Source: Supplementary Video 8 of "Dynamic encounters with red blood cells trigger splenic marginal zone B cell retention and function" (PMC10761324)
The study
The authors examine how mouse splenic marginal zone B cells sense exposure to blood flow, focusing on the adhesion GPCR CD97 and its ligand CD55. In cultured cells they use an optical trap to apply force to CD97 through CD55-coated beads.

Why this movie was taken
It is the second of two example cells for wild-type CD97; other movies show CD97 mutants. HEK293T cells express mouse wild-type CD97 fused to Scarlet (shown green) and an anillin–GFP reporter of active RhoA (shown blue). A trapped 2.2 µm polystyrene bead coated with mouse CD55 was held against the cell for about 30 s, then pulled away (2 µm/s in the methods). The white circle marks the pulling area. The blue arrowhead is an added mark at the pulling point: it appears when pulling starts and disappears when pulling ends. Single panel; the printed clock runs from 0:00.00 to 0:27.50 (min:s), about 0.5 s per distinct frame (inferred). Scale bar 5 µm.

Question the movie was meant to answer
Does the active RhoA signal at the bead site change when the bead is pulled, and if so, when and where?

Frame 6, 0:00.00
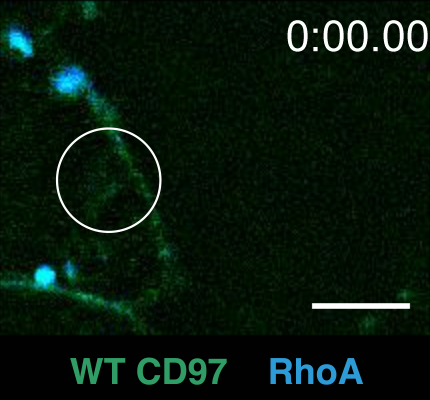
CD97 is an adhesion GPCR whose large extracellular part binds CD55, and in other work that part is held non-covalently to the seven-pass membrane part after self-cleavage. Force across the CD55 bond is thought to separate the two parts or loosen their contact, exposing a tethered agonist. The receptor can then activate Gα12/13, whose RhoGEFs load RhoA with GTP at the membrane. The anillin–GFP reporter binds RhoA-GTP, so its local build-up would report this output. For a marginal zone B cell, the pull would come from flow dragging on CD55-bearing blood cells; here a trapped bead substitutes for them, testing whether tension adds something that ligand contact alone does not.

The cell is still in its pre-pull state, since no arrowhead is present. CD97 lines the cell edge as a thin, faint band crossing the circle, and the reporter there is near background, with only faint specks and no focus, so bead contact has produced no obvious RhoA activation at this site. The reporter is instead concentrated in bright patches further along the edge and beside another membrane below, some overlapping CD97. These are probably pre-existing zones of RhoA activity or reporter-rich blebs or clusters, and they set a baseline unrelated to pulling. The bead itself is unlabelled, so its contact must be inferred.

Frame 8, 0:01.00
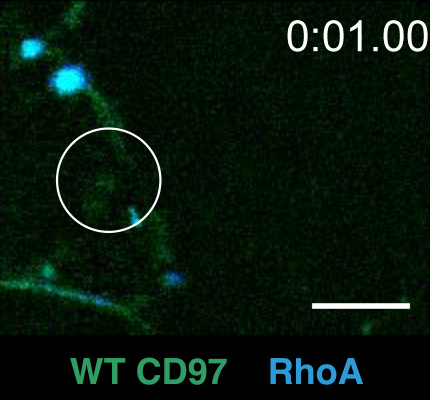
The cell is still unpulled, with no arrowhead, and its reporter is already restless, so brief bright spots cannot by themselves be read as a response to force. One cluster travels steadily by about 0.8 µm in a second toward its larger neighbour, which dims and then brightens. The spot beside the lower membrane fades, while another appears at the lower end of the cell edge. Such mobility makes fixed zones of RhoA activity less likely and favours moving blebs, vesicles or reporter aggregates that pass through a thin optical section, though rapid RhoA turnover isn't excluded.

A small speck also turns up just inside the circle's lower rim, about 1 µm inward from the line of the edge. It appears within a single half-second step and carries CD97 as well as reporter, so receptor and reporter can already arrive together at this site without any pull. It is probably a vesicle or membrane fragment, although brief receptor signalling from bead contact cannot be excluded. CD97 meanwhile becomes patchier across the circle, perhaps because the membrane shifts slightly out of focus.

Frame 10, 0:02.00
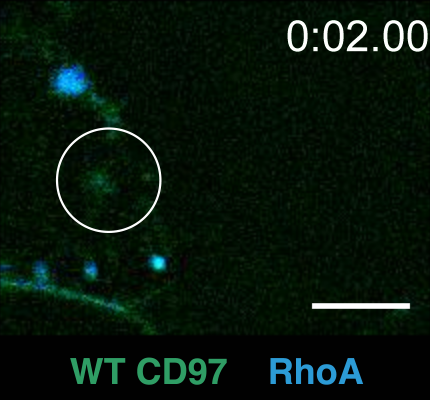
The cell is still in its pre-pull state, with no arrowhead, and its baseline reporter signal keeps turning over within half a second to a second. The small cluster near the large one fades and is gone by 0:02.00, while the large one keeps its place and size but dims. Separate spots now sit just above the lower membrane; the brightest may be the earlier spot displaced about 1 µm or a new one. This again suits mobile blebs or vesicles crossing the optical section better than stable RhoA zones.

Inside the circle, the speck near the lower rim fades away, supporting a transient particle rather than signalling. A faint reporter streak crosses the centre at 0:01.50 but does not build up. A weak, diffuse CD97 patch remains there, inward of the former edge line, as the edge itself becomes hard to trace. The membrane has probably shifted or tilted out of focus, perhaps partly under the unseen bead; receptor clustering by CD55 is possible but unproven.

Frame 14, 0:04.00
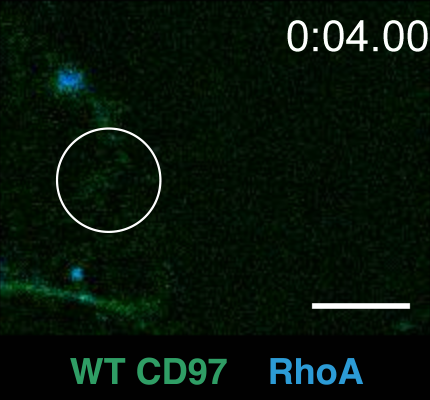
The cell is still unpulled, with no arrowhead, and the pulling site remains quiet: CD97 and the reporter both stay near background inside the circle. The weak CD97 patch there has largely dispersed by 0:02.50, leaving only a faint haze at 0:04.00. Receptors held together by bead-bound CD55 should last longer, so passing membrane or a vesicle now seems likelier than the clustering raised earlier, although loss of focus could also hide a cluster.

Elsewhere, reporter foci keep changing. The bright spot near the lower end of the cell edge shifts, dims and is gone by 0:03.50, while another appears on the lower membrane at 0:03.00 and weakens within a second. The large cluster stays in place but becomes smaller and dimmer, perhaps as a bleb retracts or leaves the optical section; bleaching may contribute. A genuine response to pulling would therefore need to rise at the bead site and last beyond these brief fluctuations.

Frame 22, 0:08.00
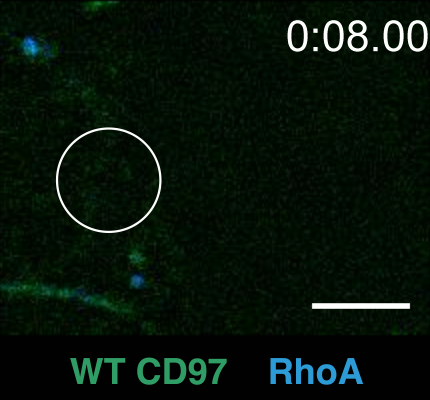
The cell remains unpulled, with no arrowhead, and no lasting RhoA signal builds at the bead site. One small reporter focus appears just inside the circle's upper rim at 0:05.50 and is gone by 0:06.00, like the earlier transient specks.

Beyond the circle, the large cluster brightens at 0:04.50, then vanishes by 0:05.50, so its earlier dimming was not mainly bleaching. A smaller focus appears about 2.5 µm further along the edge at 0:08.00, either the same structure back in the section or a new one.

Above the lower membrane, two foci behave differently. One barely moves, while the other apparently travels nearly 3 µm in about 2 s, passes close to it and turns toward the circle. As it goes, it loses reporter and CD97 becomes more evident. It is probably a vesicle or detached membrane fragment carrying both proteins; diffusion or transport could move it, and shedding of reporter or tilting in focus could explain the changing balance.

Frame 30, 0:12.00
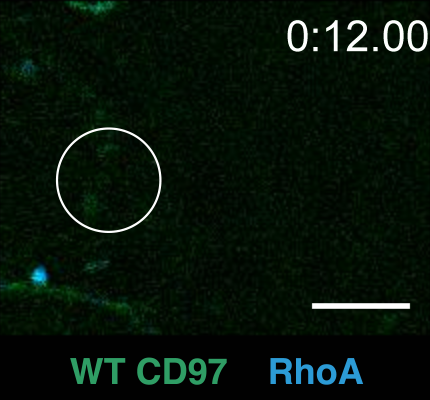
The cell is still unpulled, with no arrowhead, but its reporter now gives the longest-lived signal yet at the bead site. In the lower part of the circle, a faint CD97 patch at 0:08.50 is joined by a reporter focus at 0:09.50. The focus is brightest at 0:10.50, weakens by 0:11.50 and is nearly gone at 0:12.00, leaving a CD97 haze. Brief RhoA activation at receptor-rich membrane is possible, perhaps from bead contact, but a bleb or vesicle passing through the section would look similar, and the focus lies about 2.4 µm inside the faint cell edge. A pulling response must therefore outlast about 2 s or exceed this focus.

Comparable foci occur away from the bead: the one along the edge stays bright until 0:10.50, then dims, while another appears on the lower membrane at 0:12.00. The remaining particle above that membrane alternates between reporter-rich and CD97-rich before disappearing, so steady reporter shedding, suggested earlier, now looks unlikely; a particle with the two proteins on different parts, tumbling through the section, may explain the alternation.

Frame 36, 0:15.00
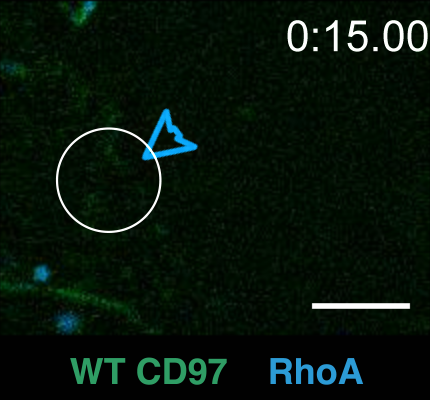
The pull on CD97 begins at 0:15.00, when the arrowhead appears at the outer side of the circle, but the cell shows no RhoA response there yet. CD97 remains a faint haze without a focus or drawn-out tether, and the reporter is near background. At 2 µm/s, the bead could have moved at most about 1 µm since the last frame. Receptor activation, Gα12/13 coupling, RhoGEF action and reporter binding probably need longer, so this first frame cannot separate no signalling from delay.

Just before the pull, two dim reporter specks cross the circle at 0:13.50 and are gone by 0:14.00, so the site starts quiet. A far brighter reporter body appears at 0:13.50 on the far side of the lower membrane, roughly 7 µm from the bead, and is much dimmer by 0:15.00. It precedes the pull, so tension cannot explain it; a bleb or vesicle passing through the section is likelier. Brightness alone therefore cannot identify a response: location and timing must match the pull.

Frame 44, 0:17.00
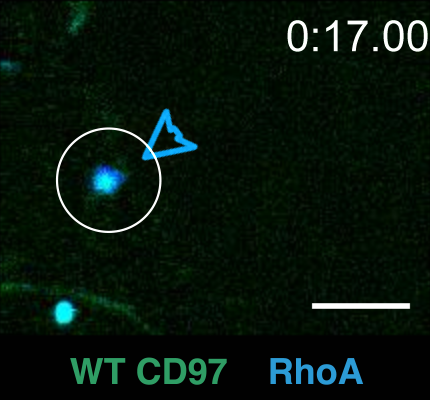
The cell now shows its first strong reporter signal at the bead site after pulling began, fitting force-triggered RhoA activation through CD97. The site is still without a focus at 0:16.50, when only a short, faint CD97 curve appears beside mid-circle, but by 0:17.00 a compact focus about 1.7 µm across fills the centre. It clearly exceeds the pre-pull foci there, meeting the brightness criterion, though persistence is untested.

Tension on CD55-bound receptors may have exposed the tethered agonist, driving Gα12/13, RhoGEF and then RhoA activation. A delay of about 2 s is fast but plausible for such a local pathway. The one-step onset could instead be a bleb or membrane pulled into the section. The faint curve half a second earlier hints that membrane was already shifting there, and the focus lies about 1 µm inside the visible cell edge. The core may also contain CD97, though the overlay cannot settle this.

The body beyond the lower membrane rebrightens right after the arrowhead appears and stays bright. Having also flared before the pull, it remains a warning against relying on brightness.

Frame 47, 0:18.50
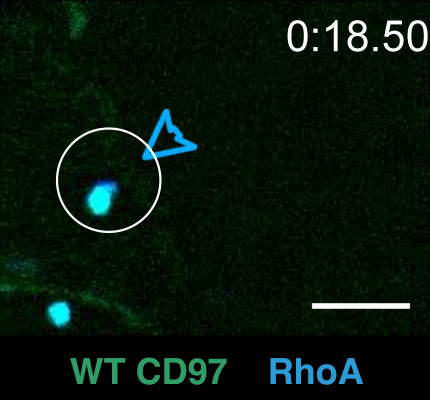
The cell is sustaining and strengthening the reporter focus at the pulled site, which supports local RhoA activation under load on CD97. The focus has lasted through four successive time points and now far outshines every pre-pull focus there, although 1.5 s of persistence does not yet pass the 2 s mark. Strong CD97 signal now fills its core, firming up the overlap suspected earlier. Tension may be gathering CD55-bound receptors into one patch where Gα12/13 and RhoGEFs keep loading RhoA, or membrane may be bunching there and raising both signals.

The focus also drifts about 0.9 µm, mostly away from the arrowhead, to about 1.8 µm inside the cell edge. It leaves a reporter-rich, CD97-poor fringe on the side facing the arrowhead, which could be active RhoA extending beyond the receptors or a neighbouring bleb with less receptor. A mobile bleb or vesicle therefore remains possible, especially as the body beyond the lower membrane, equally bright in both signals, stays nearly still with no bead marked there.

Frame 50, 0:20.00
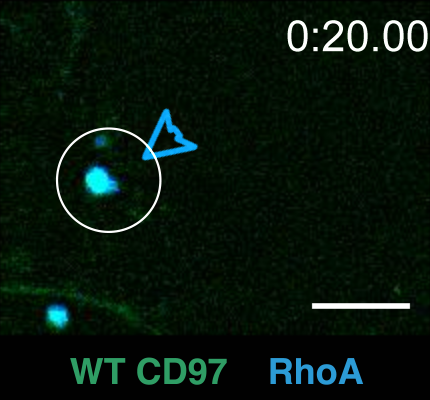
The cell is holding the reporter focus at the pulled site, which now spans 3 s (0:17.00 to 0:20.00) and passes the 2 s persistence mark. This fits continued RhoA activation while CD97 is under load, which would need GTP loading to keep pace with hydrolysis. The display looks saturated, so a further rise could be hidden.

The focus seems to have two parts. The core, rich in both CD97 and reporter, shifts slightly farther from the arrowhead at 0:19.00, then returns about 1 µm to mid-circle by 0:20.00, so its earlier drift was not a steady retreat. The reporter-rich fringe stays nearly in place, leaving it beside the core instead of facing the arrowhead. It may be anchored RhoA-active membrane next to a mobile bleb, receptor patch or vesicle. A separate small reporter speck appears under the circle's upper rim at 0:20.00.

The similar body beyond the lower membrane also persists, dimming only slightly, so persistence alone cannot prove force-driven signalling.

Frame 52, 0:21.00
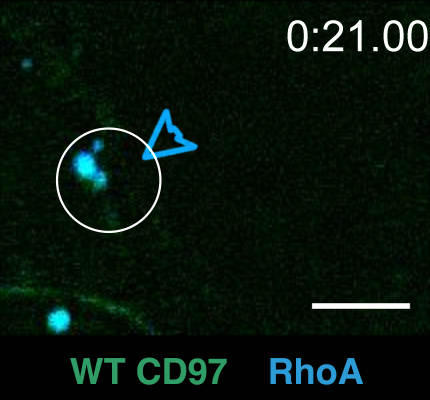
The cell keeps its active-RhoA reporter high at the pulled site, now 4 s after the focus appeared, but the signal is being rearranged rather than simply growing. At 0:20.50 the focus is still one compact core with a fringe. By 0:21.00 it has become two touching lobes: the larger lies about 1 µm away, and the smaller sits near the core's former position. Both contain CD97 and reporter, so receptor and output remain together. The membrane patch may be stretching or splitting under load, or a bleb may be shifting as a unit. Because the smaller lobe no longer looks like a CD97-poor fringe, the earlier idea of an anchored RhoA-only zone is weaker.

A small reporter speck under the circle's upper rim persists beside the main lobe, perhaps a second active spot or a fragment. The body beyond the lower membrane also stays bright and nearly still, so a shared bleb-like or vesicular origin remains possible.

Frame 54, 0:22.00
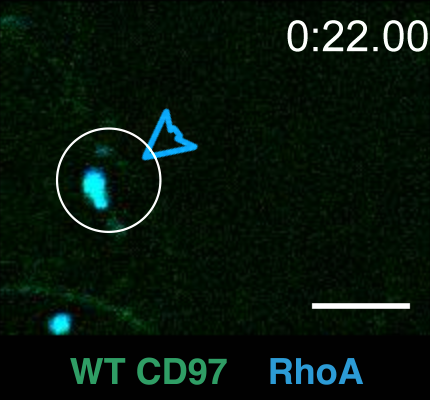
The cell keeps the reporter high at the pulled site, now 5 s after the focus appeared and 7 s into the pull, which still fits RhoA activation sustained under load on CD97. The signal is not steady, though. At 0:21.50 both lobes dim in reporter and CD97, the smaller one most, and by 0:22.00 they have rebrightened and fused into one body about 2 µm long, shifted back toward mid-circle. That argues against the lasting split suggested earlier. Because receptor and reporter fall and recover together within a second, a membrane patch or bleb moving through the section explains the dip better than RhoA switching off and on. The body beyond the lower membrane stays bright, so the dip is local.

The body, the fading speck under the upper rim and a faint CD97 patch near the lower rim form a row roughly parallel to the cell edge, but the body lies about 1.8 µm inside it. The focus is therefore not on the edge visible in this section. It may be on membrane sloping above or below the section, on an inward fold under the bead, or inside the cell. No tether is drawn out toward the arrowhead.

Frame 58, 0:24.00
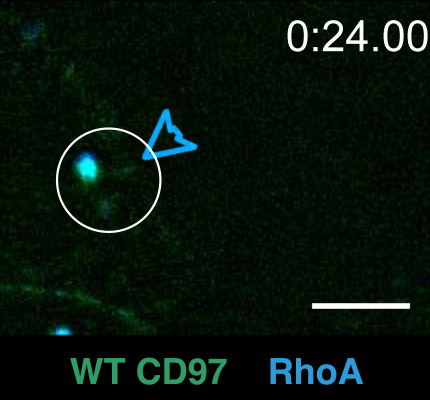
The cell still holds active-RhoA reporter at the pulled site, 7 s after the focus appeared and 9 s into the pull, but the signal is shrinking to one mobile focus, with summed reporter in the circle down by about 40% between 0:23.00 and 0:24.00. The fusion at 0:22.00 was brief: the two lobes are distinct again by 0:22.50, and the smaller nearly vanishes by 0:23.50, leaving a faint patch containing both proteins. RhoA inactivation alone would not remove CD97, so this lobe was more likely lost by leaving the section, retracting or dispersing.

The surviving lobe moves about 1 µm between 0:23.00 and 0:24.00, roughly parallel to the cell edge but well inside it, and no nearer the arrowhead. CD97 and reporter travel together, with centres only about 0.1 µm apart. That small offset kept the same sense when the focus earlier moved the opposite way, so the thin fringes it leaves say little about where RhoA is active. A bleb or vesicle travelling as a unit fits well, though force may have triggered it. The comparison body is slipping out of view, so its apparent shrinkage says nothing about RhoA.

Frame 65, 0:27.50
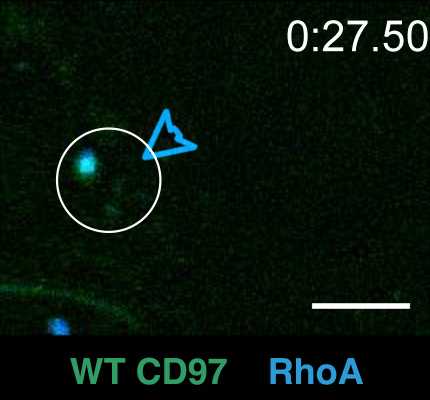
The cell still holds active-RhoA reporter at the pulled site, now 10.5 s after the focus appeared and 12.5 s into the pull, which remains consistent with RhoA activation sustained by force on CD97. The main focus stays nearly still and bright until 0:27.00, so the shrinkage noted earlier did not continue. It then dims in both reporter and CD97 at 0:27.50, one frame that may reflect focus rather than RhoA switching off.

A small spot containing both proteins appears nearer the arrowhead at 0:24.50, flickers, brightens by 0:27.00 and is gone by 0:27.50, probably a vesicle or a brief active patch. A faint CD97 line at 0:25.00 reaches the circle's upper rim and follows the course of the cell edge, which leaves the main focus about 1.8 µm inside it. The focus is then either on membrane out of line with this section or internal. The arrowhead is still present, so reversal after release is untested. The lasting signal follows pulling, but its origin stays unresolved.

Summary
CD97 binds CD55, and in other work force across that bond is thought to expose a tethered agonist [PMC8191316]; exposing it drives Gα12/13 [PMC12384904], whose RhoGEFs load RhoA with GTP, which anillin–GFP reports. Before pulling (0:00–0:14.50), the cell showed no lasting reporter build-up at the bead site. Transient foci appeared there, the longest for about 2 s around 0:10.50, while brighter mobile foci came and went elsewhere. The pull began at 0:15.00. No focus was present at 0:16.50, then a strong one appeared at 0:17.00 and brightened by 0:18.50, with CD97 prominent in its core. This probably reflects force-triggered RhoA activation, although membrane moving into the section could also raise both signals. The focus split into two lobes at 0:21.00, merged at 0:22.00 and separated again by 0:22.50. One lobe was nearly lost by 0:23.50; the other stayed bright to 0:27.00 and dimmed at 0:27.50, with the pull still marked. The focus stayed 1–2 µm inside the visible cell edge, and no CD97 tether was drawn toward the pulling point.

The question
The movie answers partly. Active RhoA reporter does rise at the bead site after pulling: the circle lacks a focus at 0:16.50, holds a strong one at 0:17.00, about 2 s after the arrowhead appears, and keeps reporter there through 0:27.50. It outshines and outlasts every pre-pull focus at that site. The signal starts in mid-circle and then moves up to about 1 µm further from the arrowhead, rather than sitting at its tip. Cause remains open because CD97 rises and moves with the reporter, and a similar body beyond the lower membrane flared before pulling, at 0:13.50. This cell alone includes no release phase, mutant or unpulled control. The companion movies favour a CD97-dependent response: two cells with the T419G mutant form no reporter focus at the circle when pulled, and the other wild-type cell forms small foci about 2 s into its first pull. Those foci are much weaker and briefer, however, and single bright foci also enter that cell's circle without a pull.

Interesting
First, CD97 and reporter dim and recover together at 0:21.50–0:22.00, and both leave the lost lobe by 0:23.50. The focus may be a bleb, vesicle or membrane fold carrying both proteins, rather than RhoA switching on in flat membrane. I am moderately confident. Fast volumetric imaging with a membrane marker and a reporter unable to bind RhoA would test this.

Second, the focus never lies on the visible CD97 edge: it appears about 1 µm inside it and stays 1–2 µm inside afterwards. The bead may be pressing on a surface above or below the section, pulled receptor might be internalized, or RhoA-driven contraction might fold the membrane inward. Confidence in the position is fair, in the cause low; a surface-only CD97 label, a labelled bead, and endocytosis or ROCK inhibitors would help.

Third, bright foci containing reporter, some with CD97, form away from the bead before pulling. They could be spontaneous blebs, contacts with CD55 on neighbouring cells, or overexpression clusters. Confidence is low; cells lacking CD97 or CD55, and low-expression cells, would separate these.

